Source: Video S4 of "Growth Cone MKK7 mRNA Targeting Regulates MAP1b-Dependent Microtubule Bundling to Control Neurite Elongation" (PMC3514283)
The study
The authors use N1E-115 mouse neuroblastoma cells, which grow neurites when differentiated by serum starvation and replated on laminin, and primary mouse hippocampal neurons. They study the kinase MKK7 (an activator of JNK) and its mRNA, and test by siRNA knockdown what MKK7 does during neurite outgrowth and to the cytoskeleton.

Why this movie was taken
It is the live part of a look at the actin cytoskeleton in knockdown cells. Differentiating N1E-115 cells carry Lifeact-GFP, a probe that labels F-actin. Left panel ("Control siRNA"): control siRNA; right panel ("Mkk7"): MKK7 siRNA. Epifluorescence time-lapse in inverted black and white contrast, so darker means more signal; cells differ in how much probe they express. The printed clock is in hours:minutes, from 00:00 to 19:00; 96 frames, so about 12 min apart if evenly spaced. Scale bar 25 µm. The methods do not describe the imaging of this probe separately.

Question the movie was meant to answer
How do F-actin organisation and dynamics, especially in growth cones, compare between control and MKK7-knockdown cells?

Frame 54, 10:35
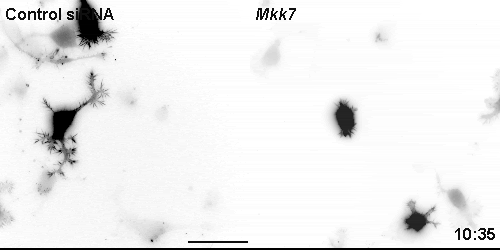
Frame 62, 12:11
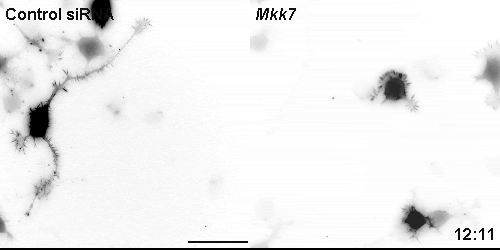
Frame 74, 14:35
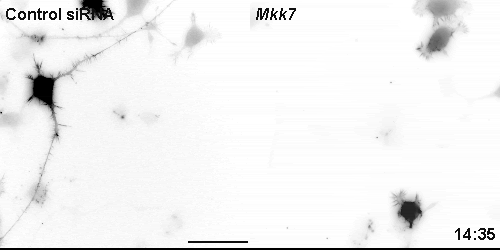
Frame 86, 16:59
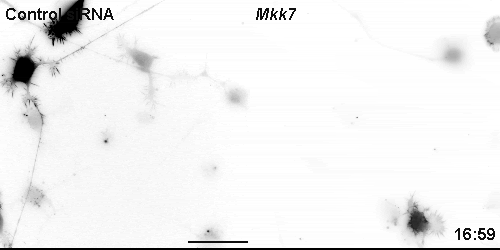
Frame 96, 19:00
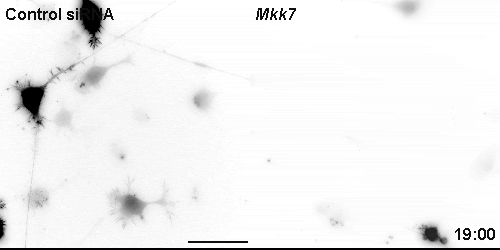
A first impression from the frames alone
The most persistent control neurite runs onto and past a stationary pale cell, which may anchor it. Seen: the lower neurite's branched tip reaches a weakly labelled cell at about 10:47-11:47, overlaps it, then extends beyond it by 12:23. The pale cell stays almost in place to the end and the shaft keeps crossing it. The neurite's long, durable phase begins at about this contact, although it was already present from about 08:11. Established: cell-cell adhesion and a firm anchor can stabilise neurites. Inference: part of the control's apparent consolidation may come from this neighbour rather than from an intact MKK7 pathway. The strong knockdown expressers mostly lack such a neighbour on their protrusions, so local neighbours are a confound the notes do not raise.

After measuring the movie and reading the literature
Neurite crosses a neighbour that may briefly grip
One growing nerve-cell process runs onto and past a faint neighbouring cell and bends there for a couple of hours, as if lightly held, but it then shifts to the neighbour's edge, straightens and still persists, and a sister process grew at the same time.

Whether the membranes touch, and whether contact lengthens neurite life, cannot be tested in this movie: there is no membrane label or optical sectioning, and there is one event. What can be tested is geometry, and it came out mixed.

The sighting is real. One control neurite hovers for about two hours, reaches a pale neighbour at frame 54, keeps its tip on it for about 70 minutes, and emerges at frame 60 before passing a second, darker cell and leaving the field.

If the neighbour anchors the shaft, the shaft should bend there and stay put. It does bend: in frames 73-85 there is an 11-19 degree bend at the pale cell, larger than anywhere measured on the shaft above in 11 of 13 frames, with two ties. The bulge is towards the cell, so tension alone would pull the shaft away. This contradicts my first draft and favours some local hold, by the cell or by laminin at that spot. But the hold is not lasting. The crossing lies near the centre in 18 of 18 frames 62-79, and well left of it in 17 of 17 frames 80-96; in the last seven frames the shaft runs straight past the margin and the neurite is still there.

Nor is the timing specific. The soma's upper neurite grew from about 18 to 44 µm over frames 53-60 and then had its tip in open space. It did brush other cells at frames 57-59, and the only branch that touched nothing was lost, which speaks the other way. One S2 control cell kept a free-tipped branch for about 3.5 hours, although its soma touched a neighbour at times.

The proposed confound is weak. Contact did not rescue knockdown cells: 0 of 2 strong expressers with prolonged contact made a long neurite, although a paler knockdown neighbour kept a short process. In S2 the control field is the sparser one (6.4% against 20.3% textured area, a crude proxy). The paper's lifetimes (n = 20 cells, Fig 4E) were not sorted by contact, so this was never tested.

Adhesion and release of tense axon shafts is known (PMC5478281), as is distal anchoring (PMC4532915). What remains is one example in neuroblastoma cells. I conclude that a temporary local hold is plausible, that the neighbour as the cause of persistence is unlikely (about 15%), and that the mechanism is untested.

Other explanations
1. Lasting anchorage by the pale cell as the cause of persistence: about 15%. For: timing, the bend in frames 73-85, loss of the one noncontacting branch (1 of 1). Against: sliding, straight shaft in 7 of 7 last frames while the neurite persists, simultaneous upper-branch growth.
2. Temporary local hold or guidance, with or without an effect on durability (overlaps the main explanation): about 55%. For: tip residence of about 70 min and the 11-19 degree bend. Against: adhesion to laminin at the same spot would look alike.
3. Distal anchorage by the darker cell (frames 66-71) or by laminin: about 45% as the main holding point; the end is out of frame for most of the time after about 72, so untested.
4. Neighbour contact as a confound of the control-knockdown comparison: about 5-10%. Against: the S2 control field is sparser (median textured area 6.4% against 20.3%, a check, crude), and 0 of 2 contacting strong knockdown expressers grew a long neurite. For: S9's MAP1b panel is denser than control but the DLK panel is not (26.2% and 8.6% against 11.8%), so density does not track outgrowth cleanly; lifetimes were not sorted by contact anywhere.
5. Overlap in projection without touching: not excluded, though less likely given the bend.

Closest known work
PMC5478281 (opened in passages): nearest. Axon shafts adhere to each other, move laterally and detach, set by adhesion against tension. Same: a tense shaft held and shifted against another neural structure. Different: axon on axon in olfactory explants, with forces measured. What is left as new is only a shaft over a neuroblastoma soma, one event.
PMC4532915 (opened in passages): cultured outgrowths are tension-generated networks anchored at their free ends. Same: a tense shaft held distally. Different: an opinion article, no neighbour contact.
PMC3514283 (source, opened in passages): same cells and movie; neighbours not considered.
PMC4754453 (listing only): review of cell adhesion molecules regulating neurite growth.

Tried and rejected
My first draft said there was no kink; chord deviation over a 48 px window (mean 0.6-0.7 µm) was too coarse, and the local angle overturned it. A check showed 1.1-1.8 px at and beside the cell in frames 66-79; its frame 80-96 profile is confirmed by overlay as hijacked in several frames. A check traces for frames 86-96 jump to the neighbour at left and are not used; a check deviations for frames 80-89 (+4.4 to -9.9 px) mix a real bend with mis-tracking and serve only as a hint. Frames 54-61 chord values and upper/lower tip lengths where masks broke or merged (58, 59, 63; 59-61) are not used. A check gain whited out the pale cell. Early pale-cell tracks (frames 1-12) were off target. Shaft contrast falls from 101 (frame 68) to 15-18 (frames 92-96); thinning, less F-actin and bleaching were not separated.

